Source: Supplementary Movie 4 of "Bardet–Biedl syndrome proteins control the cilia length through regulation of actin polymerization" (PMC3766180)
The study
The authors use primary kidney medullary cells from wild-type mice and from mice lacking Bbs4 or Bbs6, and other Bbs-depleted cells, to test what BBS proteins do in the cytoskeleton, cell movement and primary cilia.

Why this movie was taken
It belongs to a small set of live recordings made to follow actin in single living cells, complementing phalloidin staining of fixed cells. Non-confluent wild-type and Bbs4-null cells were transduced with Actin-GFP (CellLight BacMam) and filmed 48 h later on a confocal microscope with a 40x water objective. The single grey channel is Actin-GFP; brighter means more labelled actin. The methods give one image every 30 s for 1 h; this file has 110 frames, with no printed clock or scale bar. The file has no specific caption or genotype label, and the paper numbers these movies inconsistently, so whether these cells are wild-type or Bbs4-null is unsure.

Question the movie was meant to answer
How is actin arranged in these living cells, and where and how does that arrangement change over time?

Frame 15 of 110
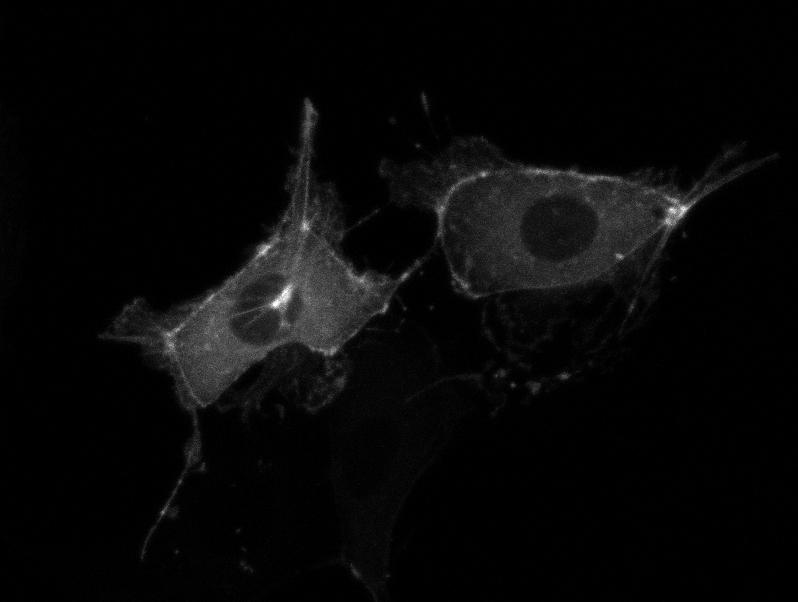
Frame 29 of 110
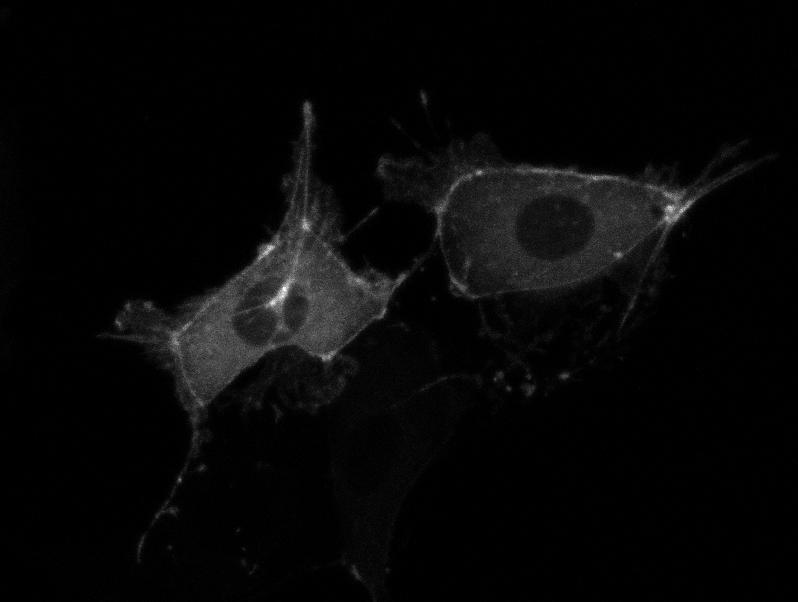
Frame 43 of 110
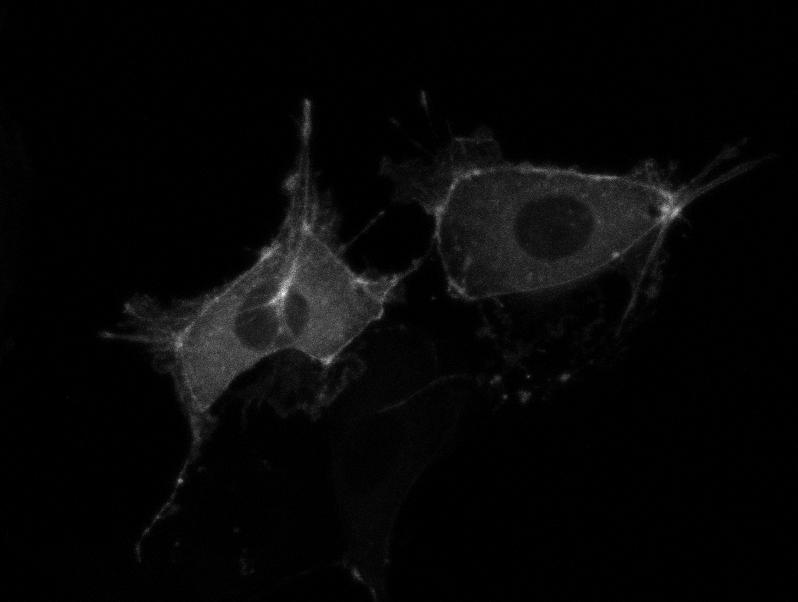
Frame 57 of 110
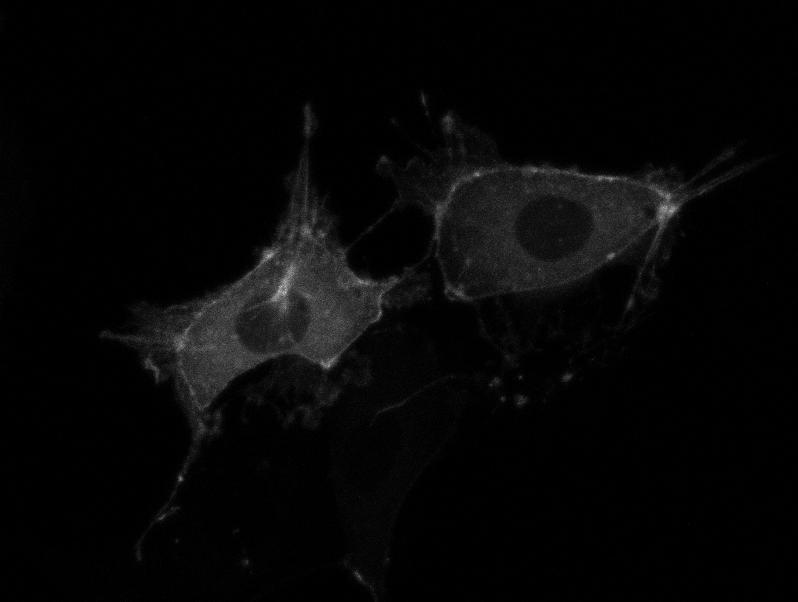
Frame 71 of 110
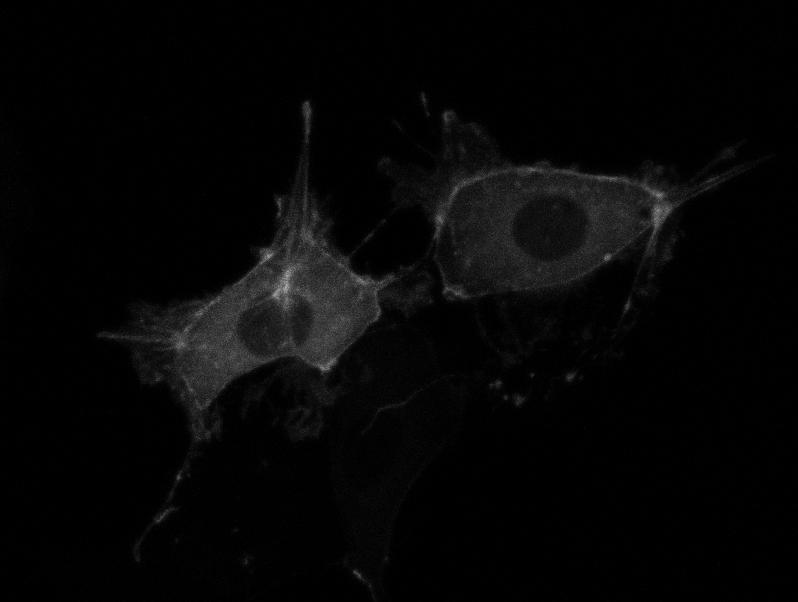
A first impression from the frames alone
Nuclear region is split and notched under a thick actin strand, then rounds up while a fine dividing line remains. Frames: at frame 1 there is one main dark nuclear area beside the focus. A second dark lobe appears by about frame 10 to 13 and becomes a distinct oval by frame 29. From frame 57 the lobes come together, and by frames 85 to 110 the outline is nearly one smooth oval crossed by a fine straight line. Established knowledge: perinuclear actin bundles can indent nuclei. Inference: one nucleus is grooved by a bundle and relaxes as the bundle thins. The remaining line could be a thin tensed bundle or cytoplasmic actin in a lasting nuclear envelope fold. Alternatives are two touching nuclei, or a nucleus sliding under an unrelated strand.

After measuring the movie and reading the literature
Nucleus appears split by overlying actin clump
In one kidney cell labelled Bbs4-null, the dark nuclear area looks split by a bright actin clump and later looks whole, but its outer outline hardly changes once both lobes are visible, so the nucleus most likely slid and turned out from under the clump; whether the clump ever dented it cannot be told.

The test that matters most came out against the proposed interpretation. If a grooved nucleus relaxed, its outline should become rounder. An ellipse fitted to the outer edge stays at 3320-3633 px, about 38 by 29 px, from frame 19 to frame 109, with no rounding. What changes is position: the ellipse shifts right and down and turns by about 40 degrees, while hub actin within it falls from 366 to 15 pixels. The decisive tests, a DNA or lamin stain and a z-stack, cannot be run.

The appearance described is real in this one cell. A bright actin hub lies at the nuclear area and sends spokes across it. At frame 1 the spokes already divide the left part into two sectors, so this is not a whole nucleus that is then split. A faint right band darkens into a distinct lobe by about frame 31, the upper-left sector disappears, and the lobes come together while cleft actin falls from 1.45 to 0.78 of cytoplasm. A notch stays beside the hub. The fine line is weak, clear only over the lower half, and its straightness was not confirmed.

I favour one nucleus sliding and turning out from under the hub. The hub remains bright, its peak falling only from 3.5 to 3.2 times cytoplasm, so thinning is not the main change. Whether it pressed a shallow groove into the nucleus is untested: the notch and a partial dark bridge, only 0.62-0.72 of cytoplasm, leave that open. Two pressed nuclei also remain possible: one of three bright cells in movie 5 is binucleate, and the barrier test did not separate the cases. A small focus change may contribute, since the neighbour nucleus grows by 10%.

No repeat was seen in either testable movie. Fig 2D shows this cell pair, labelled Bbs4-null, with an arrow to the aggregate. The paper describes aggregates and hubs but, in the passages, figures and legends read, no nuclear shape change. Its Fig 2C hubs lie near or over round nuclei without an obvious notch.

Reversible denting of nuclei by actin is known from invadopodia, and deformation by excess Rho-ROCK contractility from other cells. What is left as new is one nucleus moving relative to a Bbs4-null actin hub. Cause, force and any link to genotype are untested.

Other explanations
1) A true groove that closes as the hub leaves, about 20%. For: cleft fills, notch abuts hub, partial dark bridge under a brighter pocket. Against: outer outline constant, no rounding trend in axis ratio (Spearman 0.06); the hub does not largely thin. A local notch is not excluded, because the ellipse fit ignores deviations of a few pixels.
2) Two pressed nuclei moving as a pair, about 20%. For: late divider with notch; 1 of 3 bright cells in movie 5 is binucleate; the source paper reports defective division. The separating test did not decide: barrier 0.36-0.59 here after frame 38 against 0.58-0.92 there, nearly touching ranges. Against: common near-elliptical outline and the partial bridge, which overlap of two nuclei could imitate.
3) Focus drift, tilt or display alone, about 5%. Neighbour +10% against about +50% thresholded dark area here; regional sharpness mixed, so a contribution is not excluded. Bleaching is handled by ratios.
The late line may be a thin bundle or a fold: undecided.

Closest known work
Nearest opened: PMC4377574 (passages): actin cores of invadopodia dent nuclei by 400-500 nm and the nucleus flattens in about 20 min after their loss, seen live by TIRF. Same: actin-associated, reversible change at a nucleus. Differs: basal dents in melanoma cells, drug-induced loss, nuclear-envelope evidence; here no dent is proved. PMC5527285 (opened, passages): unrestrained Rho-ROCK actomyosin deforms and ruptures nuclei; differs by DNA and envelope markers, rupture, HeLa and cancer cells. PMC3766180 (source, opened): same cell and aggregate, no nuclear shape result found. Abstract openings only: PMC4678118 (ADF/cofilin loss, stress fibres, nuclear deformation), PMC9376816 (nuclei invaginate around external obstacles), PMC5730574 (apical actin cables and nuclear shape), PMC8043254 and PMC9120458 (nuclei moved by dorsal actin cables). Left as new: only one Bbs4-null-labelled cell whose nucleus shifts and turns relative to its actin hub.

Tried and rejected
My earlier reading, that the outline rounds as a groove relaxes, was rejected after the outer-ellipse test: area and axis ratio have no trend over the fitted frames (Spearman -0.03 and 0.06). The rise in dark area/hull from about 0.7 to 0.85 reflects the dark mask filling in, not a rounder outer outline; hulls after frame 85 were contaminated and not used. The first segmentation failed and the second merged stray fragments. The barrier test did not separate one from two nuclei. The line fit was poor, and the top-edge tracker failed after frame 28. Regional sharpness gave mixed trends.

